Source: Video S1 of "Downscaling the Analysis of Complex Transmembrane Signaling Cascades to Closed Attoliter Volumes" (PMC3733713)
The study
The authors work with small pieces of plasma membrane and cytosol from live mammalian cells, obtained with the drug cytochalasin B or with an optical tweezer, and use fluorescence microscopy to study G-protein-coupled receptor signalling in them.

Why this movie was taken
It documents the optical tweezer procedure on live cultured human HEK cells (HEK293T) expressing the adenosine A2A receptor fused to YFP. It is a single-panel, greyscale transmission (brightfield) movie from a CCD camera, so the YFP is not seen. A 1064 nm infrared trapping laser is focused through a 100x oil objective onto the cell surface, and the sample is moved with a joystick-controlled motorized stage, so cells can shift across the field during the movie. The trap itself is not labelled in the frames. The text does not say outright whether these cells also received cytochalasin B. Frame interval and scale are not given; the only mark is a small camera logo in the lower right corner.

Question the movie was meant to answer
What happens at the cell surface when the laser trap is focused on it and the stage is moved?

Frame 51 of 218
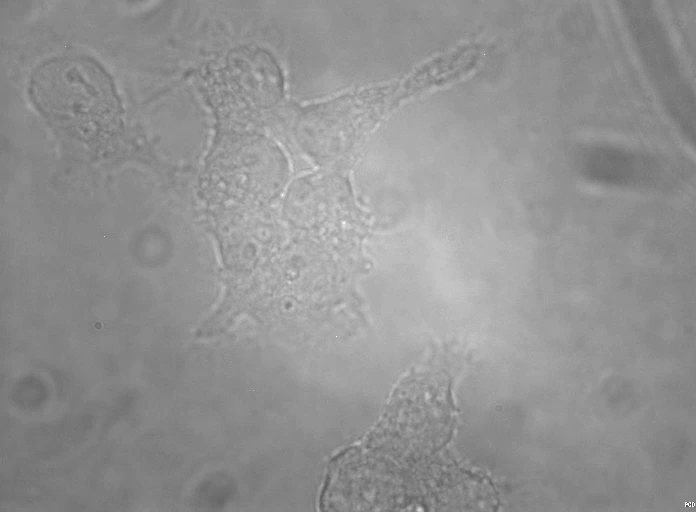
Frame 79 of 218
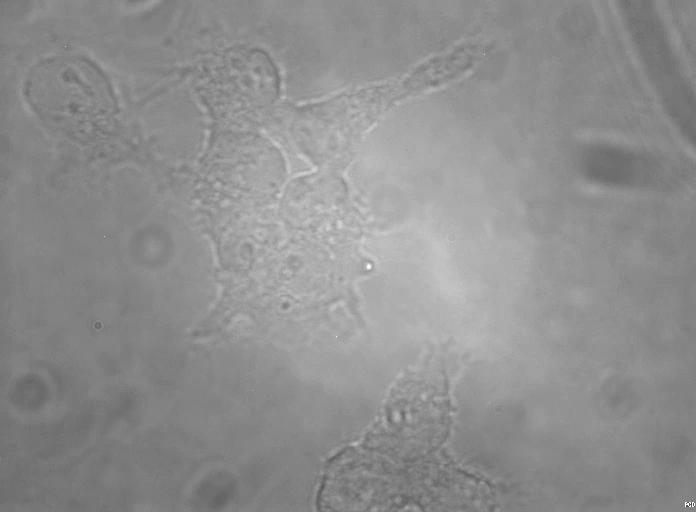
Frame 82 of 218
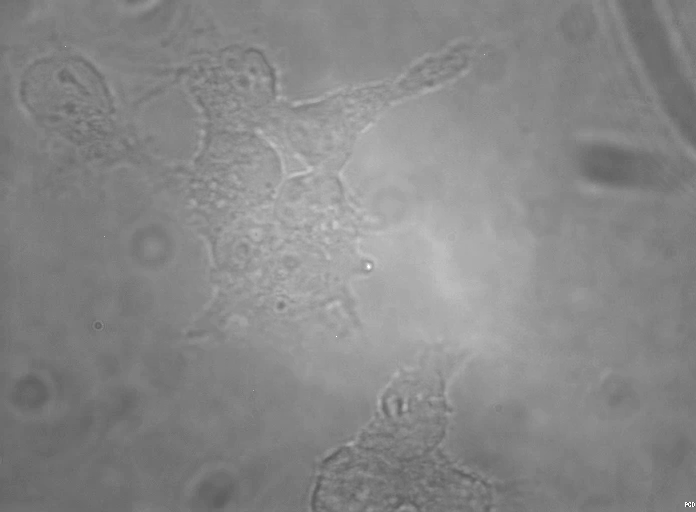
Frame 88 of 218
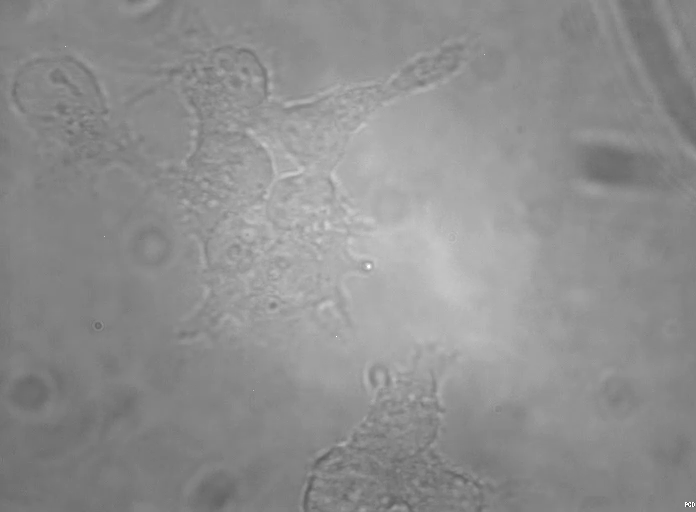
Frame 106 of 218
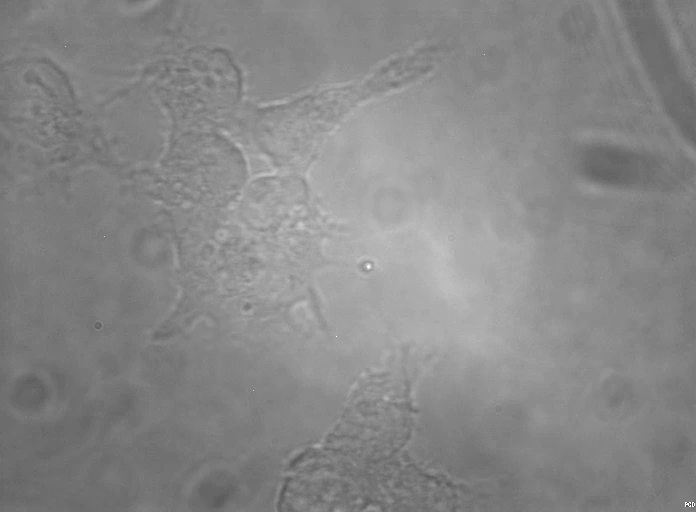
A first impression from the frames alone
The trap may grip a refractile granule inside the lobe and draw the membrane out from within. Seen: a small round body already sits inside a lobe of the margin by frame 51. It brightens sharply between frames 65 and 69, before any pull. When the stage moves, the lobe caps the body and stretches around it (frames 79-88), and the later packet is a bright core within a dark rim. Established: an optical trap pulls hardest on objects of high refractive index, and bare bilayer gives little contrast. Inference: the handle could be a granule or organelle pressed outward against the membrane, so that the bilayer is wrapped around it. The packet would then carry an organelle as well as plasma membrane and cytosol, which would change its signalling content. A pre-existing bleb, an external particle stuck to the surface, or scattered laser light are alternatives.

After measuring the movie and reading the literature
Bright trapped spot is not clearly a granule
In the one capture filmed, the bright dot inside the pulled membrane packet sits at a spot fixed in the camera image, where a faint ring was already visible before the cell arrived, so the movie does not show that the trap grabbed a granule already inside the cell.

There is one movie and one capture, and the tests that would settle the cause (laser blocked, organelle label, power log) cannot be run on it.

The first reader saw a small round body inside a lobe of the cell margin, saw it brighten before the pull, and proposed that the trap had gripped an organelle and drawn the membrane out from within.

The events are real. A bright body lies in the lobe by frame 51, and its contrast triples between frames 65 and 69, before the pull. None of 99 other granules in the same cells rises by more than 4.2 grey levels, against about 40 for the core. The lobe then stretches around it and leaves as a packet with a bright core and dark rim.

The history differs from the account given. From frame 66 the body stays within about 0.4 px in the camera frame while the cells travel more than 200 px. Averaged opening frames show a faint ring at the same place when the nearest cell edge is about 60 px away, and the ring ignores the 33 px shift that brings the cell over. The margin arrives near x 350 and bulges to x 378, while 11 of 11 other cell sites stay within 1 px. The bright body emerges there at frames 45-49. Focus sharpened over those frames, so part of that emergence may be optical.

My reading, which is inference, is that the spot is the trap focus and that the core is gripped cytosol and membrane, laser scatter, or both. I put this at 60%.

Two arguments I used earlier failed on testing. Rim darkening, which I took as a sign of lensing, was under way before the step, and light near the core rose overall. The packet's outline sits off-centre from the core, but this does not follow stage speed (Spearman -0.12), so drag is not shown either. A granule handle remains possible at about 20%, and an external particle already in the trap at about 12%: the ring, unlike 5 of 5 static marks, does not persist, though the packet may hide it.

The source paper says that what is gripped is unclear and that submicrometre intracellular particles could reinforce trapping. Its Fig 5G shows this packet as a small fluorescent ring with a dim centre, without organelle marker. Direct trapping of organelles is known. What remains is a caution: in this one capture, the bright core is not evidence that the packet carries an organelle.

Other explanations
(a) Granule or organelle as handle, drawn into the trap at frames 44-49 or 65-69: about 20%. For: compact core, peak about 2x the brightest of 99 control granules; core and envelope are separable, the envelope centre lying 2-4 px left of the core and furthest late. Against: no granule is seen arriving; a fixed light spot gives the same picture; the offset does not follow stage speed (Spearman -0.12, p = 0.58, 23 time points to frame 190), so the picture of a vesicle trailing a held granule by drag is not supported.
(b) External particle already in the trap before contact: about 12%. For: the ring is there from frame 1 and ignores the stage shift. All 5 of 5 clear static optical marks persist to the end (correlation 0.69-0.98) whereas the ring pattern does not (-0.16 and 0.06). Against: the later packet may simply mask the ring; the lobe edge lies outside the core; Fig 5G shows receptor fluorescence as a small ring with a dim centre, a membrane envelope, though too coarse to place the core.
(c) Laser light reaching the camera: allowed inside the best explanation. For: fixed position, net added light. Against it alone: the core emerges only once the lobe covers the spot and fades late (about 64 to 34).
(d) Ring is only dirt on the optics, unrelated to the trap: about 5%. It would remove the earlier-object argument, but not the fixed position of the core or the lobe growth.
(e) Pre-existing bleb brought into focus: about 3-5%; focus did change at frames 35-50, and cytochalasin B is not ruled out.
(f) Codec artefact: about 1%; repeated frames exist (48, 50, 58) but the step is local and lasts.

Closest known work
Nearest: PMC3733713 (opened), the source: same packet and same hypothesis as a remark, untested. PMC4809892 (opened): review of optical tweezers on organelles; same in that Golgi bodies and peroxisomes are trapped directly inside cells by index difference and trapped Golgi remodel the attached ER; differs in being plant cells with no plasma membrane packet extracted. PMC9954793 (opened): near-infrared light biases cell edge advance over minutes; differs in a defocused beam chosen to avoid trapping and far lower power. PMC5642572 (opened by word search only): cytochalasin B vesicles; no hit for organelle words. PMC11069511 (not opened; listed): giant vesicles from organelles. Left as new: only the frame-level description of this one capture (fixed spot, earlier ring, lobe growth, brightening step), with no established biological meaning.

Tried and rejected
Focus jump, cell motion and global brightness as causes of the step: rejected. Drag as cause of the off-centre core: no relation to stage speed, so withdrawn. Rim darkening as sign of refraction: it exceeds 150 of 150 places elsewhere in the cells, but was under way before the step, so withdrawn. Ring as ordinary dirt: 5 of 5 static marks persist and the ring does not, but the packet may mask it, so only weak evidence. Core jitter against a dirt mark: failed, mark not localised. Tracing a granule into the spot: none seen. Literature searches gave no direct test (a final search was refused).

